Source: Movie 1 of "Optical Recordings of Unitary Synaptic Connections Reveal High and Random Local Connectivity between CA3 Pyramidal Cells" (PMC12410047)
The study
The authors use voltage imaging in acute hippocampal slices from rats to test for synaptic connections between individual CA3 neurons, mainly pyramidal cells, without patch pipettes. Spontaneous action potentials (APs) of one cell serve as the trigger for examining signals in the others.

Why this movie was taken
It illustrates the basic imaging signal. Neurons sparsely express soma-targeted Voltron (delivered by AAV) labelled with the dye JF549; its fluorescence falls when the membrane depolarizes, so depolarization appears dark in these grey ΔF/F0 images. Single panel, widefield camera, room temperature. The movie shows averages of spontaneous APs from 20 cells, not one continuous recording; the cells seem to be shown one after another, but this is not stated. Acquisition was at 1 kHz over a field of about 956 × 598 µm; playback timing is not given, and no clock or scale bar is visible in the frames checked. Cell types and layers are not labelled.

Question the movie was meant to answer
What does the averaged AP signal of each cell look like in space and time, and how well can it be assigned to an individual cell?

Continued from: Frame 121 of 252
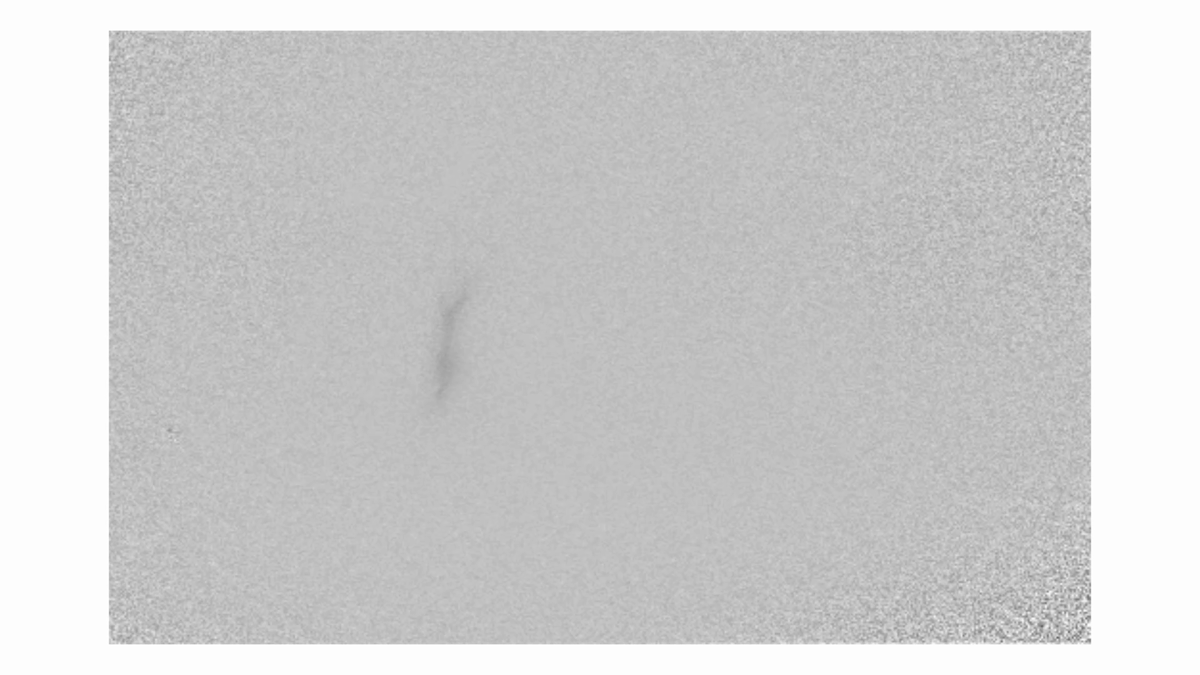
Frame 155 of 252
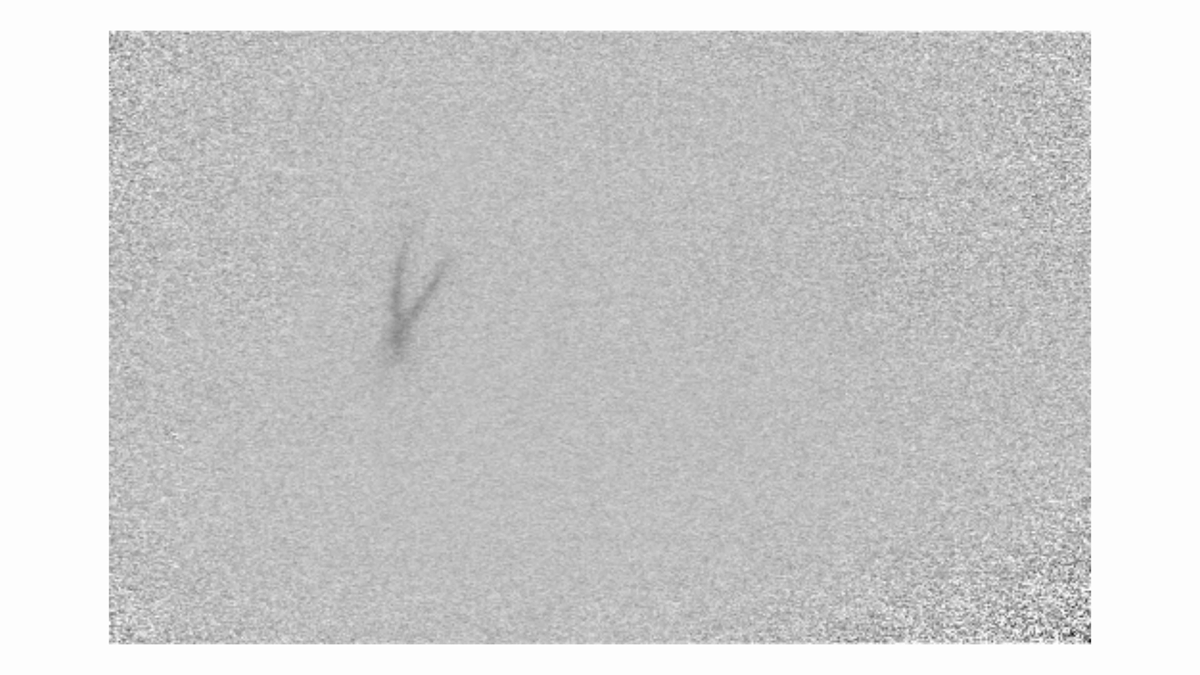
Three more neurons fire in turn. The first, near the far side of the field, has a compact soma with short processes on opposite sides, lying crosswise to most cells seen so far. Its spike is the briefest yet: a faint foot, a strong peak, then a fall of soma and processes together to about half within one image. Fast potassium currents ending a narrow spike would do this. Other cells lost at most about a third by the same stage, so together with its orientation this points toward a fast-spiking interneuron, whose spikes are characteristically short elsewhere in cortex (PMC3741302), but a pyramidal cell where the layer curves, or a shifted trigger time, is not excluded.

The second, over 400 µm away, has a classic pyramidal layout: one long apical-looking dendrite and several splayed basal-looking ones. Its soma stays strongly depolarized while the distal tips become clearer, again consistent with a spike spreading outward.

The neuron active now, about 80 µm from the second, sends two diverging processes from one end of its soma. CA3 apical dendrites often split near the soma, which would explain this, though two overlapping synchronous cells cannot be excluded. The stronger grain suggests fewer averaged spikes. No neighbour visibly responds.

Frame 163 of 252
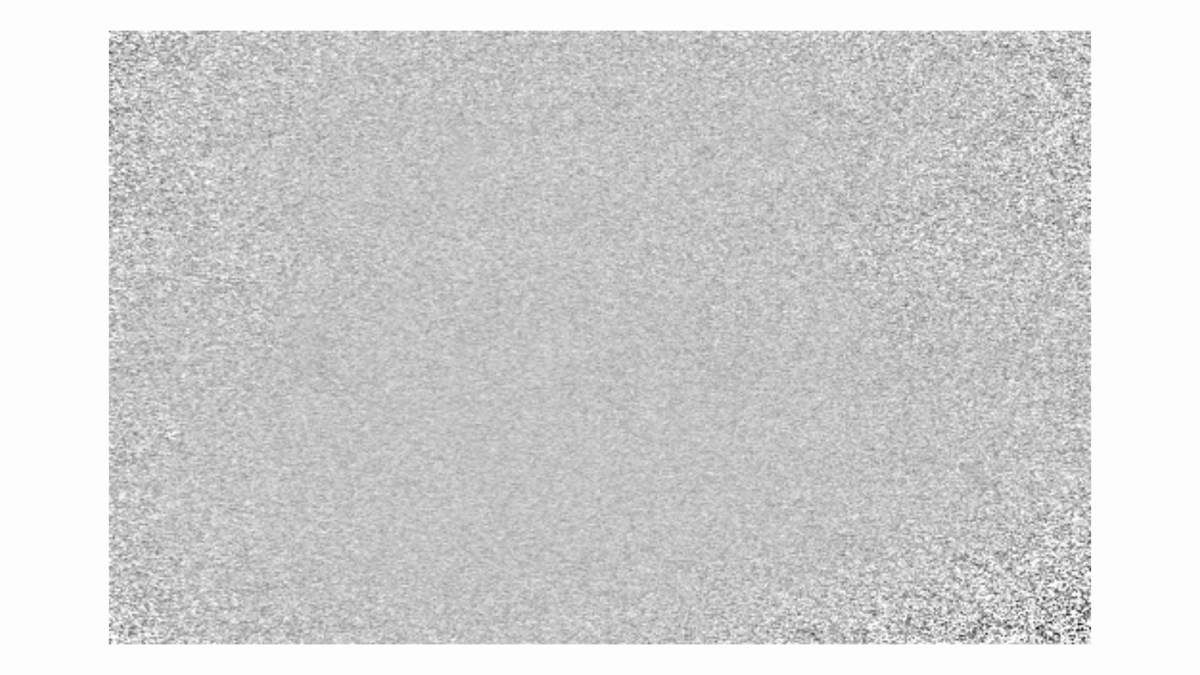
The neuron with two diverging processes carries its depolarization outward: its soma weakens while both processes become clearer toward their tips. In earlier cells the soma mostly stayed strong as the dendrites filled in; here it is already declining, so this is better evidence that the dendrites peak later. A likely cause is a spike that starts near the soma and propagates back into the dendrites, where the depolarization is typically later and broader, while potassium currents are already repolarizing the soma. Both branches strengthen together from a common base, which favours one cell with a dendrite split close to the soma, although a synchronous overlapping neighbour is still possible.

Soma and dendrites are then undetectable, and the grain is stronger across the field. This probably marks the baseline of another average built from fewer spikes, so the loss does not show complete repolarization. No other neuron visibly responded during the spike, and none is clearly active now.

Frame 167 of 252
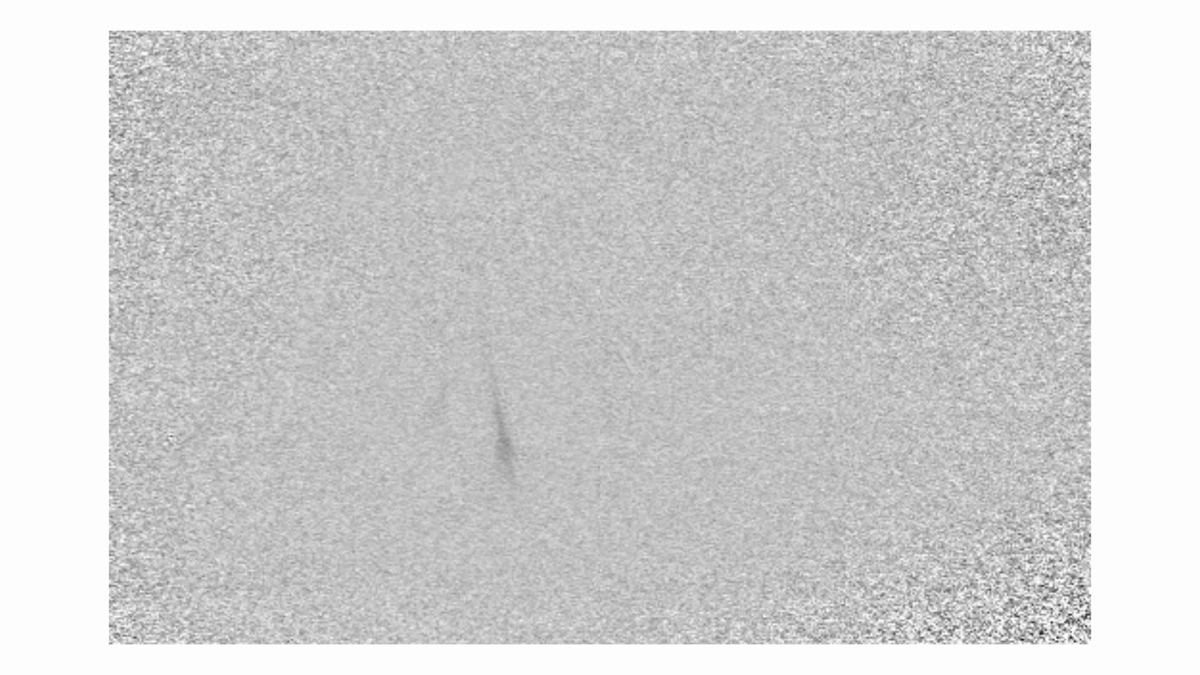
A new neuron depolarizes out of the quiet baseline, which supports reading the previous frame as the start of another average. The grain is similar in both frames, as expected if they belong to the same small average. Depolarization is strongest in a slender soma and continues along one tapering, apical-looking dendrite for roughly 100 µm, with a short process at the opposite end. That layout suggests a pyramidal cell. In most earlier averages the step out of the blank image brought the cell close to its full signal, so this is probably near the peak of the spike, with sodium current having charged the soma and nearby dendrite, but one frame cannot fix the phase.

A faint, roughly parallel streak lies about 75 µm from the soma. It is at the same place as the late partner that followed an earlier neuron's spike (frames 66–75), so it is probably the same structure and not noise. Here it appears in the same image as the trigger's spike, leaving little or no time for a synaptic delay; shared input or correlated firing explains that more easily than drive from this cell, although averaging over jittered spikes could hide a lag.

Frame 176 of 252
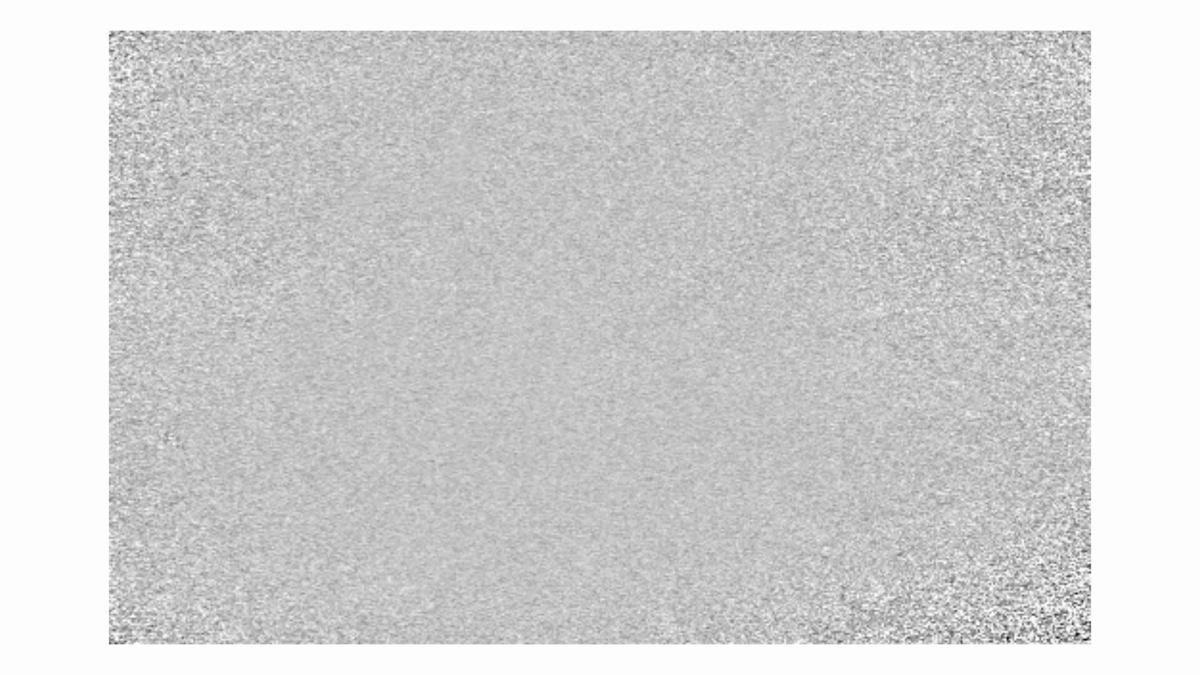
The spiking neuron begins to repolarize. Its slender soma loses about a fifth of its signal first, while the thin apical-looking dendrite stays faintly depolarized and can be followed at least as far out. Potassium currents are probably already pulling the soma down while the dendrite, invaded later by the backpropagating spike, lags behind, as in the cell with two diverging processes. The signal here is weaker, so the evidence is too. The decline fits the previous frame having been near the peak.

Soma and dendrite are now undetectable, and no other neuron is clearly active. This quiet state comes 13 frames after the last one, which fits the steady pacing of successive averages, so the loss need not be full repolarization.

The faint streak about 75 µm away had already faded into the grain while the trigger cell was still depolarized. Such a brief response suits coincident spikes in some trials better than a lasting synaptic potential. Its return to a site that was active before makes pure noise unlikely.

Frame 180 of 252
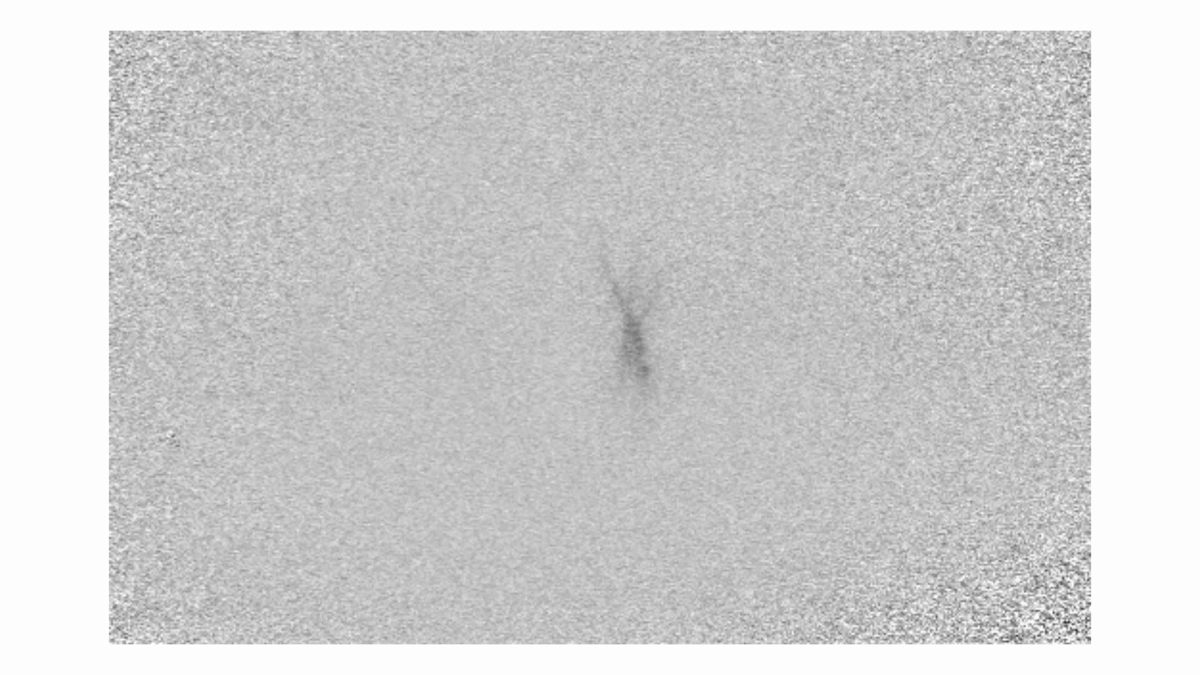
Another neuron depolarizes out of the quiet baseline, and the grain is similar in both frames, so this is probably the cell whose spikes trigger the current average. Its signal is strongest along an elongated core about 60 µm long, too long for a soma alone, so it probably combines the soma with a thick proximal dendrite. From one end a thin process runs for roughly 85 µm, with a shorter, fainter branch diverging near its base. That fits a CA3 pyramidal cell whose apical dendrite splits close to the soma.

Depolarization is moderate and concentrated in the core, as expected if sodium current is charging the soma and proximal dendrite before the finer branches are fully invaded, but one frame cannot exclude a later phase.

A compact focus at the opposite end, about 35–40 µm from the middle of the core, could be the soma itself, a basal dendrite or a synchronous neighbour. The surrounding haze may be basal dendrites or scattered light, which makes assignment to one cell less certain here. No separate neuron visibly responds.

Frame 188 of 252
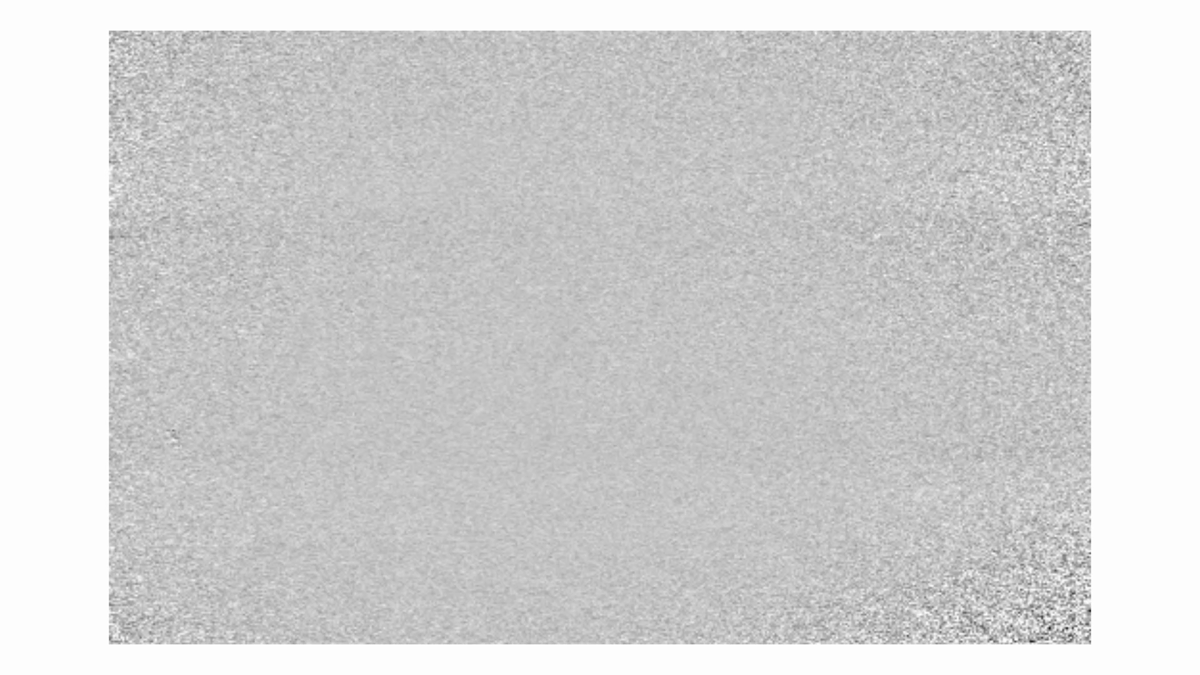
The neuron's depolarization spreads into its apical-looking dendrites while its core stays about as strong as before. The main thin process becomes more distinct. The fainter side of the tree, which I described as one branch, resolves into at least two, so at least three branches now fan out from the end of the core. This supports reading the previous frame as an early phase, with the spike probably backpropagating from near the soma and peaking later in the thinner dendrites. The branches strengthen together and converge on one base, favouring a single CA3 pyramidal cell with a tree dividing close to the soma.

At the opposite end, the compact focus stands out less while the haze remains, slightly splayed. Basal dendrites would explain this, but scattered light or a synchronous neighbour is not excluded.

All these signals are then gone together, 12 frames after the last quiet state, so another average has probably begun and full repolarization is not shown. No other neuron visibly responded.

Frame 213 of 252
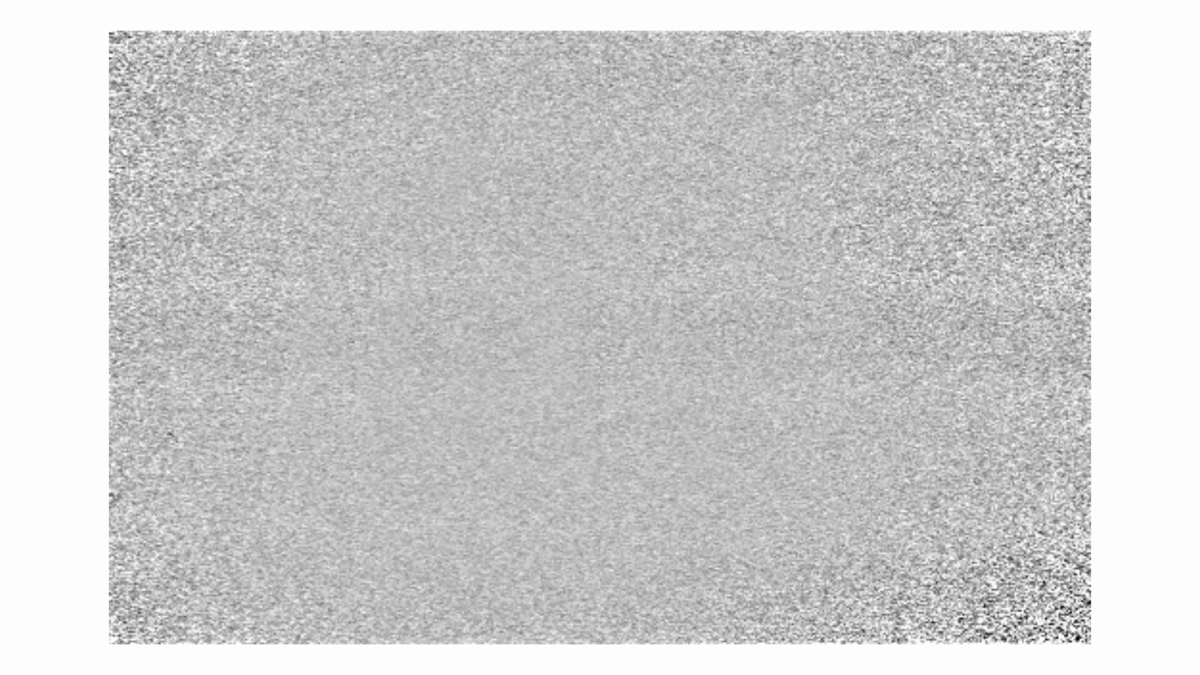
Two neurons fire in successive averages, each with a faint possible partner. The first has a soma with a dendrite on one side and short processes on the other, a pyramidal-like layout. About 175 µm away, the site of the movie's first neuron depolarizes at the same time, growing to about 6% of that cell's own spike. A trace barely above the grain was perhaps already there in the preceding quiet image. A response that starts before the spike favours shared drive or correlated firing of a busy cell over a postsynaptic response.

After a quiet gap, a second neuron, nearly 360 µm from the first, depolarizes in its soma and thick dendrite. Its soma then loses about a fifth while its distal dendrite roughly doubles, good evidence that the dendrite peaks later, as a backpropagating spike would. Mainly in this later phase a patch appears about 85 µm from its soma. It is the same site that lit up after one earlier neuron and together with another (frames 66–75 and 163–176), so noise is unlikely. A lag of one image, perhaps 1 ms, would suit an interneuron excited by several pyramidal cells, but the structure is unidentified and shared firing remains as likely.

All signals are now gone and the grain is much stronger, so the next average probably contains few spikes.

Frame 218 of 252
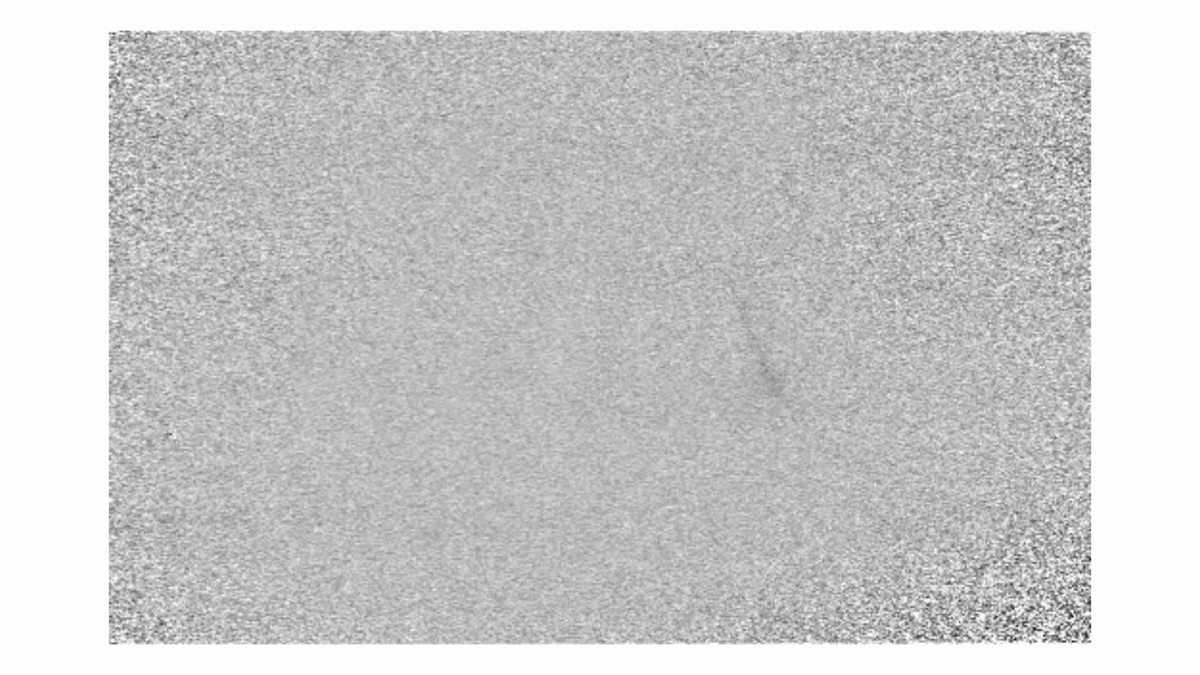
A new neuron has begun to depolarize out of the quiet baseline. The grain stays about as strong as before, so this is probably the same small average, with this cell's spikes as the trigger. Its signal is strongest at one thickened end, probably the soma, and thins along a single tapering process traceable for about 100 µm. That fits a pyramidal cell with its apical dendrite, although the type is not labelled. The depolarization is weaker than most earlier spikes but close to those of the two neurons just before it. Coming straight after the blank image, as full spikes have done in most averages, it is probably already the spike; a cell lying out of focus would also look weak, and one frame cannot fix the phase.

A very faint patch lies about 190 µm from the soma, beyond the dendrite's visible end. It could be a correlated neighbour or a distal stretch of dendrite, but it barely exceeds the grain, so noise is as likely and nothing synaptic can be inferred.

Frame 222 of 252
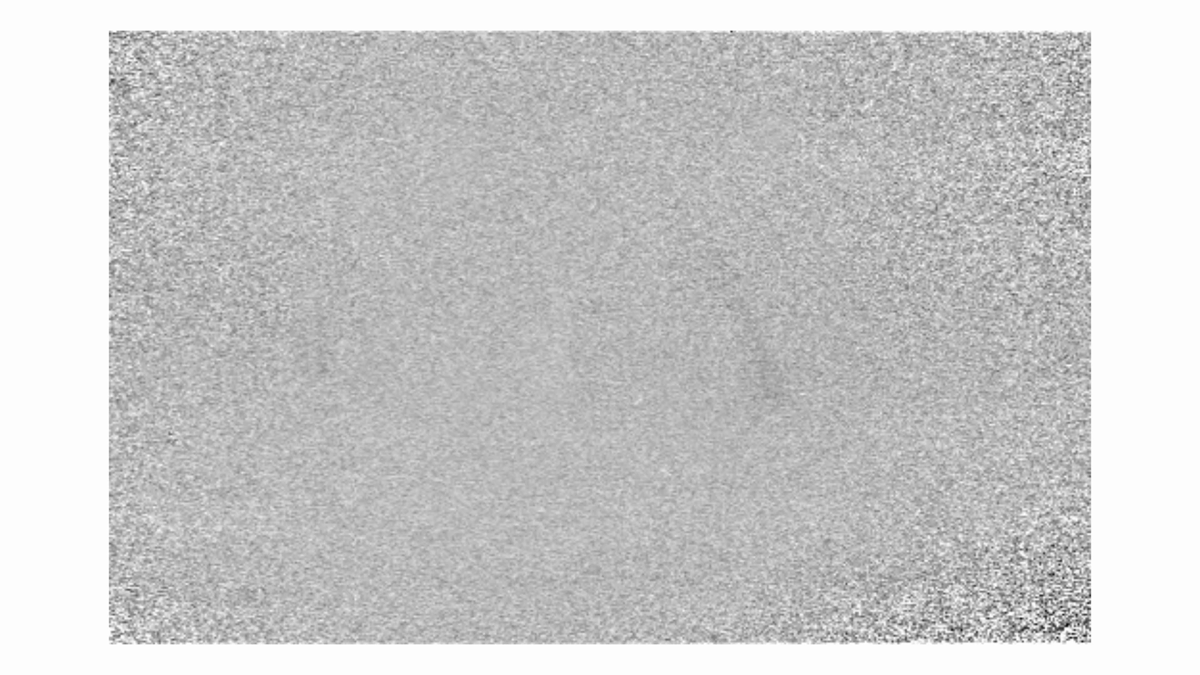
The neuron's depolarization has weakened without being lost: its soma has dropped by about a quarter and looks broader and less distinct, while the thin dendrite, though patchy in the grain, can still be followed about as far out. This fits potassium currents beginning to repolarize the soma while the dendrite, invaded later, lags behind, but the noise makes it weak evidence. The decline supports the earlier frame having been near the peak. The grain stays similar, so this is probably still the same small average and not a switch to another cell.

The broader outline could come from slower dendritic depolarization, scattered light or a synchronous neighbour, which makes assignment to one cell less secure. The faint patch beyond the dendrite has gone, favouring noise. Another faint spot, roughly 435 µm away, barely exceeds the grain and is no evidence of a connection. The site of the movie's first neuron is now slightly paler than its surroundings, again as if spikes of that cell lay in the baseline of a small average, although inhibition is not excluded.

